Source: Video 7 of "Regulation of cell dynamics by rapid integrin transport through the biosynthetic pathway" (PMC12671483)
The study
The authors use the RUSH (retention using selective hooks) system to hold newly made integrin α5 in the endoplasmic reticulum of cultured U2OS human cells, release it in synchrony with biotin, and follow where it goes on different extracellular matrix proteins.

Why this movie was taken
It is part of a test on narrow adhesive lines, which support front-rear cell polarity. A U2OS cell expresses RUSH-α5 (integrin α5 with an extracellular EGFP tag) together with the ER hook. It sits on a 9 µm-wide line coated with fibronectin and anti-GFP; the anti-GFP traps the tagged integrin where it reaches the cell surface and limits its diffusion. A companion movie uses collagen. Single panel, spinning-disk confocal, one fluorescence channel (RUSH-α5) shown as an intensity colour code, apparently dark blue/purple for low and yellow/white for high (no colour key in the frames). Biotin was added after the 0 min frame. One frame per minute; the printed clock runs from 0 to 44 min. No scale bar.

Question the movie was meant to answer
After release, does the distribution of RUSH-α5 along the cell change, and how do the two cell ends compare over time?

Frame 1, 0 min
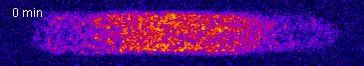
The cell is keeping its newly made integrin α5 in the endoplasmic reticulum. In RUSH systems, an ER-resident streptavidin hook grips a streptavidin-binding peptide on the cargo, and biotin breaks that grip. α5 normally pairs with β1 in the ER, leaves in COPII carriers, matures in the Golgi and travels to the plasma membrane, where α5β1 binds fibronectin and links it to actin. Here, anti-GFP on the line should also hold the extracellular EGFP tag once it is exposed on the underside, so signal building up there would mark where integrin arrives rather than where it later diffuses. The 9 µm line confines the cell to one axis, so delivery to its two ends can be compared.

Before biotin, RUSH-α5 fills the broad middle of the elongated cell as a mottled, mesh-like signal and thins toward both ends, as expected for ER, which is usually denser around the cell centre; some of the fine grain is probably camera noise. No compact Golgi-like spot stands out, and neither tip has a bright rim or adhesion-like streaks; the close-up at one tip shows only faint signal at the cell margin. One end is somewhat dimmer and more tapered, but this single frame cannot say which is front or rear.

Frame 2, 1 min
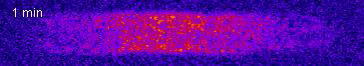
RUSH-α5 is still spread through the ER one minute on. Biotin has gone in since the last frame and is probably already entering the cell and freeing α5 from its streptavidin hook, but unhooking by itself moves nothing: α5 must still gather at ER exit sites and be packed into COPII carriers. In other RUSH experiments, cargo usually takes several minutes or more to build up in the Golgi.

The signal keeps its broad, mottled distribution, densest in the middle and thin toward both ends, with no compact Golgi-like cluster, clear moving carriers or bright rim at either tip. It has dimmed along the whole cell, including the ends, while the surroundings look slightly brighter. Such a uniform drop is too early and too widespread to read as export; a focus shift when biotin was added, or bleaching, is more likely. Neither end has gained integrin over the other.

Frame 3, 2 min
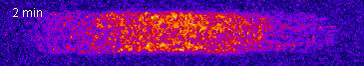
RUSH-α5 still occupies the ER two minutes into the experiment, with no visible sign of export. The signal has brightened again along the whole cell, most in the middle, where a coarse network of bright strands around darker gaps now stands out, as expected for crowded ER tubules and sheets. Toward one end, faint streaks run along the cell's long axis. These are probably ER tubules drawn out along microtubules, though one frame cannot rule out noise.

Synthesis and EGFP maturation are too slow to add this much integrin in a minute, so the cell's ER has most likely come back into focus. That recovery argues against bleaching, which I had offered as a cause of the earlier dimming.

Some α5 may already be unhooked and gathering at ER exit sites, but no growing spots or compact Golgi-like cluster show it. Neither tip has a bright rim or adhesion-like patches, so there is no evidence yet of delivery favouring one end.

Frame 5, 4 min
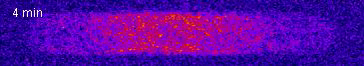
RUSH-α5 still looks mostly ER-held four minutes in. At 3 min the bright network in the cell's middle is much as it was a minute earlier, including a dimmer central patch where the ER is probably sparser, perhaps at the nucleus. By 4 min the signal has dropped sharply along the whole cell, but its profile is the same: densest in the middle, thin toward both ends.

Integrin leaving the ER should drain more gradually and build up elsewhere, and no Golgi-like cluster or surface patch has gained what the ER lost. Another slip in focus is therefore more likely, as at 1 min, although some early export could be hidden beneath it.

A few small bright spots stand out against the dimmer ER. They could be α5 gathering at ER exit sites, which is expected about now, but they appear in only one noisy frame. Faint specks near one tip at 3 min do not persist, so neither end shows lasting delivery.

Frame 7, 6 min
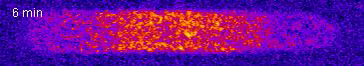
RUSH-α5 is still mostly in the ER, but the cell now shows its first candidate for integrin gathering at one place. A small patch near the cell's middle stands out weakly at 5 min, and by 6 min it is larger and among the brightest points in the cell. Its recurrence in nearly the same place makes pure noise less likely. It could be cargo collecting at clustered ER exit sites or entering the early Golgi, which would fit this time after biotin, but a dense knot of ER coming into focus would look similar.

The surrounding ER stays dim at 5 min, then brightens along the whole cell at 6 min, too abruptly for new synthesis, so focus recovery is again likely. That return argues against a large loss of ER cargo at 4 min. Most small spots seen then have not clearly persisted, which weakens their reading as exit sites.

Both ends brighten only with the rest of the cell, with no lasting rim or adhesion-like patches to suggest surface delivery.

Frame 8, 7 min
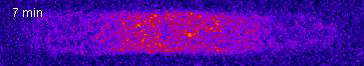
Newly made integrin α5 now looks more convincingly concentrated at one site near the cell's middle, although most of it is still in the ER. The patch first noted at 5 min persists in the same place for a third frame, now as a small spot that stands out sharply while the ER around it dims. It has also lost brightness, so it has not clearly gained cargo, but its persistence favours a real structure: probably clustered ER exit sites or early Golgi, where COPII carriers would deliver unhooked α5. A dense ER knot remains possible.

Other small bright spots are scattered through the middle of the cell on either side of it. They could be exit sites filling with cargo, but they need to recur to count.

The dimming affects the whole cell, like the earlier reversible drops, so focus again explains it better than sudden export. Neither end shows a bright rim or adhesion-like patches.

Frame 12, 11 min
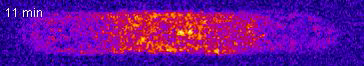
Newly made integrin α5 is now collecting near the cell's middle, the clearest sign so far of movement out of the general ER. The small spot seen at 7 min gains a neighbour at 8 min, forms a patchy arc around a dimmer centre at 9 min, and becomes two compact bright foci by 10 min. The ER at 10 min is about as dim as at 7 min, yet the foci are brighter, so focus alone does not easily explain the gain. They are probably early Golgi elements or clustered ER-Golgi intermediates receiving COPII-delivered α5, which makes a static ER knot less likely.

At 11 min the whole cell brightens abruptly, probably another focus change, so the foci's extra brightness then cannot all be new cargo. Another spot recurs near one lateral edge from 8 to 11 min, possibly an exit site.

The cell also seems to be protruding at its blunter end. Its detectable margin has crept about 2.5 µm outward since 0 min (taking the cell's width as the 9 µm line), in bright and dim frames alike, while the opposite margin has not moved. ER or a little early surface α5 filling an existing, unlabelled lamella could look the same. Neither tip is yet enriched.

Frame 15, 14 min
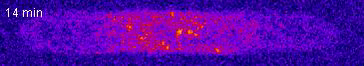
Integrin α5 is concentrating further at pre-Golgi or early Golgi sites near the cell's middle, while much of it still lies in the ER. The two foci persist in every frame, and a weaker third spot joins them on one side from 12 min. At 13 min the ER is no brighter than at 11 min, perhaps slightly dimmer, yet the foci are brighter, which fits continued COPII delivery. By 14 min foci and ER have dimmed together, so this is probably another focus slip rather than cargo leaving the Golgi.

Several smaller spots now recur in nearly fixed places, including the one near a lateral edge and another near the opposite edge. That makes noise unlikely and favours ER exit sites, which in other mammalian cells are often long-lived and move little. They encircle a dimmer patch, possibly the nucleus, with the main foci at its border.

Neither tip gains a lasting rim or adhesion-like patch, so surface delivery is not yet evident.

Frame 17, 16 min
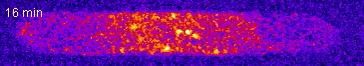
Integrin α5 keeps accumulating at the pre-Golgi or early Golgi sites near the cell's middle while the ER still holds much of the rest. At 15 min the ER is about as dim as at 14 min, yet the two main foci are brighter and a third stands out more clearly beside them, which fits continued COPII delivery. The scattered spots, including those near both lateral edges, persist, supporting stable exit sites.

At 16 min ER and foci brighten together within a minute, so focus recovery probably explains most of the jump and the foci's extra brightness cannot all be new cargo.

The cell's blunter end now brightens more than the tapered one, and a small patch appears at its extreme tip. This could be the first α5 trapped at the surface, but so early after biotin, and in one frame, ER coming into focus or a slight tilt is equally plausible. It must persist while the ER dims to count as delivery.

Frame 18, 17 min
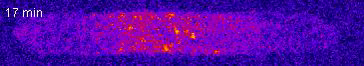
Integrin α5 stays concentrated at the central pre-Golgi or early Golgi sites and the scattered probable exit sites, and the first hint of a gain at one end is holding. The whole cell dims within this minute, and the ER mesh falls back to roughly its level before the 16 min jump. Such a reversal is too fast and widespread for ER emptying, so it supports focus recovery as the cause of that jump.

The spots near both lateral edges and beside the central foci remain in place as the ER around them fades, which strengthens the case that they are discrete, cargo-rich structures. One of the main foci has weakened more than its neighbours, and an edge spot now rivals them. A change in focal plane could cause this, so it does not show cargo moving between sites.

At the blunter tip the 16 min patch is no longer distinct, but the tip has not lost its relative gain: it holds about 0.4 of the mid-cell level, against 0.25 at 15 min, while the opposite end stays near 0.23. That weakly favours early α5 arrival there over focus alone. The same margin has kept creeping outward, now nearly 4 µm from its starting position, while the opposite end is still in place.

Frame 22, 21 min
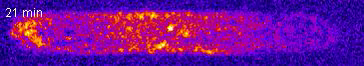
Integrin α5 is now building up at one end of the cell, the first good candidate for polarized surface delivery. This tip, where the 16 min patch appeared, climbs from about half the mid-cell level at 18 min to about 1.3 times it at 21 min, with small bright spots by 20 min, while the opposite end barely changes. The rise continues through dim frames, so focus alone cannot explain it.

By 21 min the whole cell brightens, probably through another focus change, but this tip gains far more than the other end and forms clustered patches rivalling the central foci. Carriers are probably bringing α5 here, where anti-GFP and fibronectin could trap it at the surface. In HeLa cells, RUSH cargo caught on anti-GFP also appears at hotspots beside focal adhesions [PMC6605799]. Carriers waiting beneath the membrane, or a tilt favouring this end, remain possible.

The loading end is also the one whose margin has been creeping outward, nearly 5 µm since 0 min or about 0.2 µm per minute, while the opposite margin stays put. That makes it the likelier front, although the cell is lengthening rather than migrating. The central foci persist, and the leading one has drifted a few micrometres toward this end, so Golgi-like sites still hold cargo as delivery apparently begins.

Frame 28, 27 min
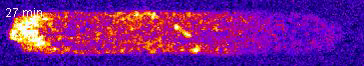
The cell is now loading newly made integrin α5 strongly onto one end. The enriched tip dims with the whole cell at 23 min, but by 24 min it is brighter than at 22 min although the cell body is not. At 26 min the body is again near its 22 min level while the tip is far brighter, so focus cannot explain the gain. A whole-cell brightening adds to the jump at 27 min, when the tip reaches the top of the display scale. The opposite end barely changes.

Oblique streaks and patches recur in the tip, with a fairly abrupt inner border. This fits α5 exocytosed locally and trapped by anti-GFP or fibronectin-bound adhesions, better than carriers merely passing through, though docked carriers may contribute. The body just behind the border also gains relative to mid-cell, more weakly.

Two central foci persist and look joined by 27 min, probably linked Golgi elements still holding cargo. One lateral-edge spot shifts 2 to 3 µm toward the loaded end by 24 min, more like a moving intermediate than a fixed exit site, unless a neighbour replaced it. Mid-cell ER stays filled, but the body toward the dim end has lost about a third of its early signal in comparably bright frames, which fits slow ER draining. Having advanced until about 21 min, the loaded margin now nearly holds still.

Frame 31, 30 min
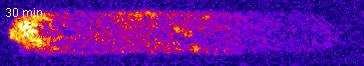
The cell keeps adding integrin α5 to the same end through 29 min. The tip's brightest patches fill in and merge while mid-cell stays near its 27 min level, so this gain is mostly local. Because the tip is at the top of the display scale, its true rise is hidden.

At 30 min ER, foci and tip all dim within a minute, again more like a focus slip than sudden ER emptying or integrin loss. The tip still far outshines the rest, and its oblique patches reappear in about the same places. The most enriched zone keeps its inner border, as expected if anti-GFP or fibronectin-bound adhesions hold α5 near where it is exocytosed. Behind that border, though, a weaker signal is also rising: the neighbouring body has reached the mid-cell level, having been well below it until delivery began. Some α5 is probably being delivered there too, or is slowly spreading from the tip. The opposite end gains nothing lasting.

The link between the central foci weakens at 29 min, before the dimming, so these probable Golgi elements may be rearranging. Their fading at 30 min, shared with the lateral-edge spot, does not show cargo leaving.

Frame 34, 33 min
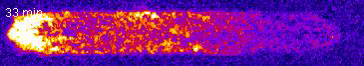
The cell is still adding newly made integrin α5 to its enriched end, though more slowly, while retaining what has arrived. From 30 to 32 min the tip's patches and inner border stay nearly fixed and mid-cell stays equally dim, yet the tip climbs from about 3.3 to 3.7 times the mid-cell level and the body just behind it also gains. Since the body's middle does not brighten, focus is an unlikely cause. The fixed pattern again fits α5 held near where it was exocytosed by anti-GFP or fibronectin, with slow exchange and new arrivals on top.

At 33 min tip, ER and edge spots all brighten within a minute, so focus recovery is again likely. The tip is off the display scale, which hides any real gain there. The opposite end brightens only faintly.

The central foci look weaker at 32 min and at 33 min barely exceed the ER around them, although the tip and edge patches brighten strongly. These probable Golgi elements may be passing cargo on, but a focal plane nearer the cell's underside would have the same effect. A cluster along one lateral edge also recurs throughout, as either exit sites or a minor surface site. Neither margin clearly moves over these minutes.

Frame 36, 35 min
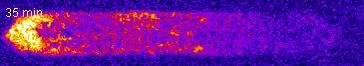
The cell is holding its newly made integrin α5 at the enriched end and still slowly adding to it. The tip stays off the display scale at 34 min, then dims together with the ER and edge spots at 35 min, so another focus slip is likelier than integrin being removed. At 35 min mid-cell is slightly dimmer than at 32 min, yet the tip is brighter, about 4.2 times mid-cell against 3.7, so the load has grown even though part of the tip is still saturated. Its bright zone keeps the same notched inner border and arms along both lateral edges. That stability fits α5 trapped by anti-GFP or in fibronectin adhesions, which often concentrate at the cell's periphery.

The two central foci stand out again at 34 min as the ER around them fades, and weakly at 35 min. This weakens my 33 min suggestion that they were passing their cargo on; these probable Golgi elements still hold some.

The opposite end gains nothing. The enriched tip's margin sits about half a micrometre further out at 35 min while the opposite end has not moved, perhaps a small renewed protrusion, but it must persist to count.

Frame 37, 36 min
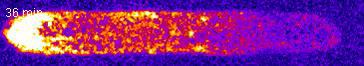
The cell still holds its newly made integrin α5 mainly at the enriched end, and this minute shows no clear new transport step. Tip, ER and edge clusters all brighten together, and even the opposite end rises faintly. That is too fast and widespread for a burst of exocytosis, so another focus recovery is likelier. The tip is again off the display scale, so any real gain there is hidden.

The rise does bring out how far α5 has shifted from its starting layout. The early ER was densest mid-cell and thin at both ends; now signal falls from the loaded tip through the body to a dim far end. Some of the patchy body signal, and the arms along both lateral edges, may be α5 trapped on the underside rather than ER cargo, but one channel cannot separate them.

A faint outline at the opposite tip must persist to count as delivery. The enriched margin keeps the small gain seen at 35 min. It now lies between 5 and 6 µm beyond its 0 min position while the dim end has stayed in place, so the loaded end behaves as the protruding one, although the cell lengthens rather than migrates.

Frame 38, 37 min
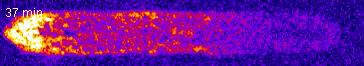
The cell keeps its newly made integrin α5 at the loaded end, with a small net gain once focus is allowed for. Tip, body and far end all dim together, reversing most of the 36 min rise, so that rise was probably focus recovery rather than a burst of exocytosis. But compared with 35 min, when mid-cell was almost as bright, the tip is somewhat brighter and the body just behind it has gained about a fifth. Delivery, or slow spread from the tip, therefore continues across these minutes.

As the tip drops partly back within the display range, its bright oblique patches, separated by dimmer gaps, reappear behind a nearly unmoved margin. This again fits α5 held in discrete places by anti-GFP or in fibronectin adhesions, rather than a freely mixing surface pool. The clusters along both lateral edges also stay in place while the ER between them fades, so they are discrete structures, either exit sites or minor surface sites. Spots remain where the central foci lay, so probable Golgi elements may still hold some cargo.

The outline at the opposite tip fades to a trace with the rest of the cell, so it does not count as delivery there.

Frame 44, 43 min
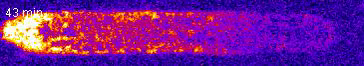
The cell keeps its newly made integrin α5 at the loaded end, which goes on extending slowly while the other end holds its place. The sideways jumps at 40 and 42 min carry the whole cell by nearly 2 µm and reverse, so they are not movement of either end. Allowing for them, the loaded margin turns from pointed to blunter by 40 and 42 min and sits up to about a micrometre further out than at 37 min; at 41 and 43 min its very tip leaves the field. The dim end's margin wavers by about half a micrometre, too little and too faint to call retraction. A protruding, α5-rich end beside a static one makes the loaded end the likelier front.

Behind the loaded tip, near one lateral edge, patches resolve by 42 to 43 min into streaks along the cell's axis. They are probably α5 held in elongated adhesions on fibronectin, though aligned carriers are possible.

Tip brightness falls and recovers with much of the cell, and it has levelled off relative to mid-cell, though saturation may hide a gain. The zone just behind it still rises relative to mid-cell by 43 min, so new α5 may now be settling there. The dim end gains no lasting integrin, and faint central spots may mark residual Golgi cargo.

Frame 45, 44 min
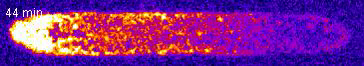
The cell ends the recording with its newly made integrin α5 still strongly polarized toward one end. Tip, body and far end all brighten within this minute, so focus recovery probably explains most of the rise. The loaded tip is off the display scale, which hides any new delivery. Its inner border keeps its place relative to the edge clusters, as expected if anti-GFP or fibronectin-bound adhesions hold α5 near where it arrived.

Those clusters and both ends shift together, so the loaded tip's apparent pullback is not retraction. Allowing for that shift, its blunt margin lies between 6 and 7 µm beyond its 0 min position, while the dim end is about where it began. The cell has therefore lengthened at the α5-rich end, which favours that end as the front, but without withdrawal at the other it has not migrated.

A faint rim reappears at the dim end, as at 36 min. It could be a little surface α5, but it shows only when the whole cell brightens. Over 44 min, α5 has gone from densest mid-cell to concentrated at one end, with a weaker gradient through the body behind it, while the other gained little. Body signal remains, some perhaps still in the ER.

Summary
RUSH-α5 is held in the ER by a hook. Biotin frees it to leave in COPII carriers and, by the usual route, pass the Golgi to the cell surface, where anti-GFP and fibronectin can hold it. At 0 min α5 fills the ER, densest mid-cell and thin at both ends. A compact site appears near the cell's middle at 5–7 min. Two foci form by 10 min, probably early Golgi elements or ER-Golgi intermediates; they stay traceable, fading after about 35 min, while smaller recurring spots suggest ER exit sites. From 16–18 min one end gains α5 relative to the body. It loads fastest at 19–29 min and more slowly until about 37 min, after which saturation hides its course. Its bright zone keeps its inner border, as expected for trapped integrin, while a weaker gradient builds in the body behind it. The body toward the other end loses signal slowly, which fits ER draining. Whole-cell brightness swings are probably mostly focus changes.

The loading end also protrudes: its margin advances nearly 5 µm by 21 min, about 0.2 µm per minute, nearly pauses, then gains about 2 µm more by 44 min. The opposite end stays put.

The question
Yes, the distribution changes: RUSH-α5 goes from densest mid-cell to strongly concentrated at one end. The ends are similar until about 15 min; by the last ten minutes the loaded tip is at least tenfold brighter than the far end on the display scale, a lower bound because of saturation. The opposite end gains only a faint rim when the whole cell brightens. The movie answers this clearly for this cell. It answers only partly whether the loaded end is the front: that end protrudes, but the dim end does not retract, so the cell lengthens rather than migrates. In the companion collagen cell both ends brighten from about 16–20 min to similar levels, so one-sided loading is not automatic on a line. One cell of each kind cannot show that fibronectin is the cause.

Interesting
1. The end that later loads extends before it brightens: its margin is about 2.5 µm out by 11 min, when neither end is enriched. Protrusion may set the delivery site before new integrin arrives. Moderately sure; ER or a little early surface α5 spreading into an existing, unlabelled lamella could look the same. Test with a membrane marker, and by inhibiting Rac or Arp2/3 before biotin.

2. The probable Golgi foci are small and stay more than 30 µm from the loaded tip, although the leading one drifts about 4 µm toward it from 7 to 22 min. In cells on unpatterned fibronectin in the same study, large perinuclear clusters dominate within 5–7 min. Here carriers may travel far to fuse selectively, as post-Golgi carriers do near focal adhesions in HeLa cells [PMC6605799]; or the focal plane misses the Golgi; or some α5 leaves peripheral ER without passing the Golgi, as CFTR can when ER-to-Golgi traffic is blocked [PMC5220342]. Low confidence in any one. Test with Golgi, ER and microtubule markers, surface glycosylation assays, fast TIRF imaging of pHluorin-tagged α5, and nocodazole.

3. Patches along both lateral edges persist, and late body signal grows toward the loaded end: the zone just behind the tip rises from about 0.4 to 1.9 times mid-cell. This is probably surface delivery graded along the cell, or slow spread from the tip. Fairly sure of the gain, less sure of its cause. Test with surface-only anti-GFP staining without permeabilization, plus Sec31 and paxillin labels.

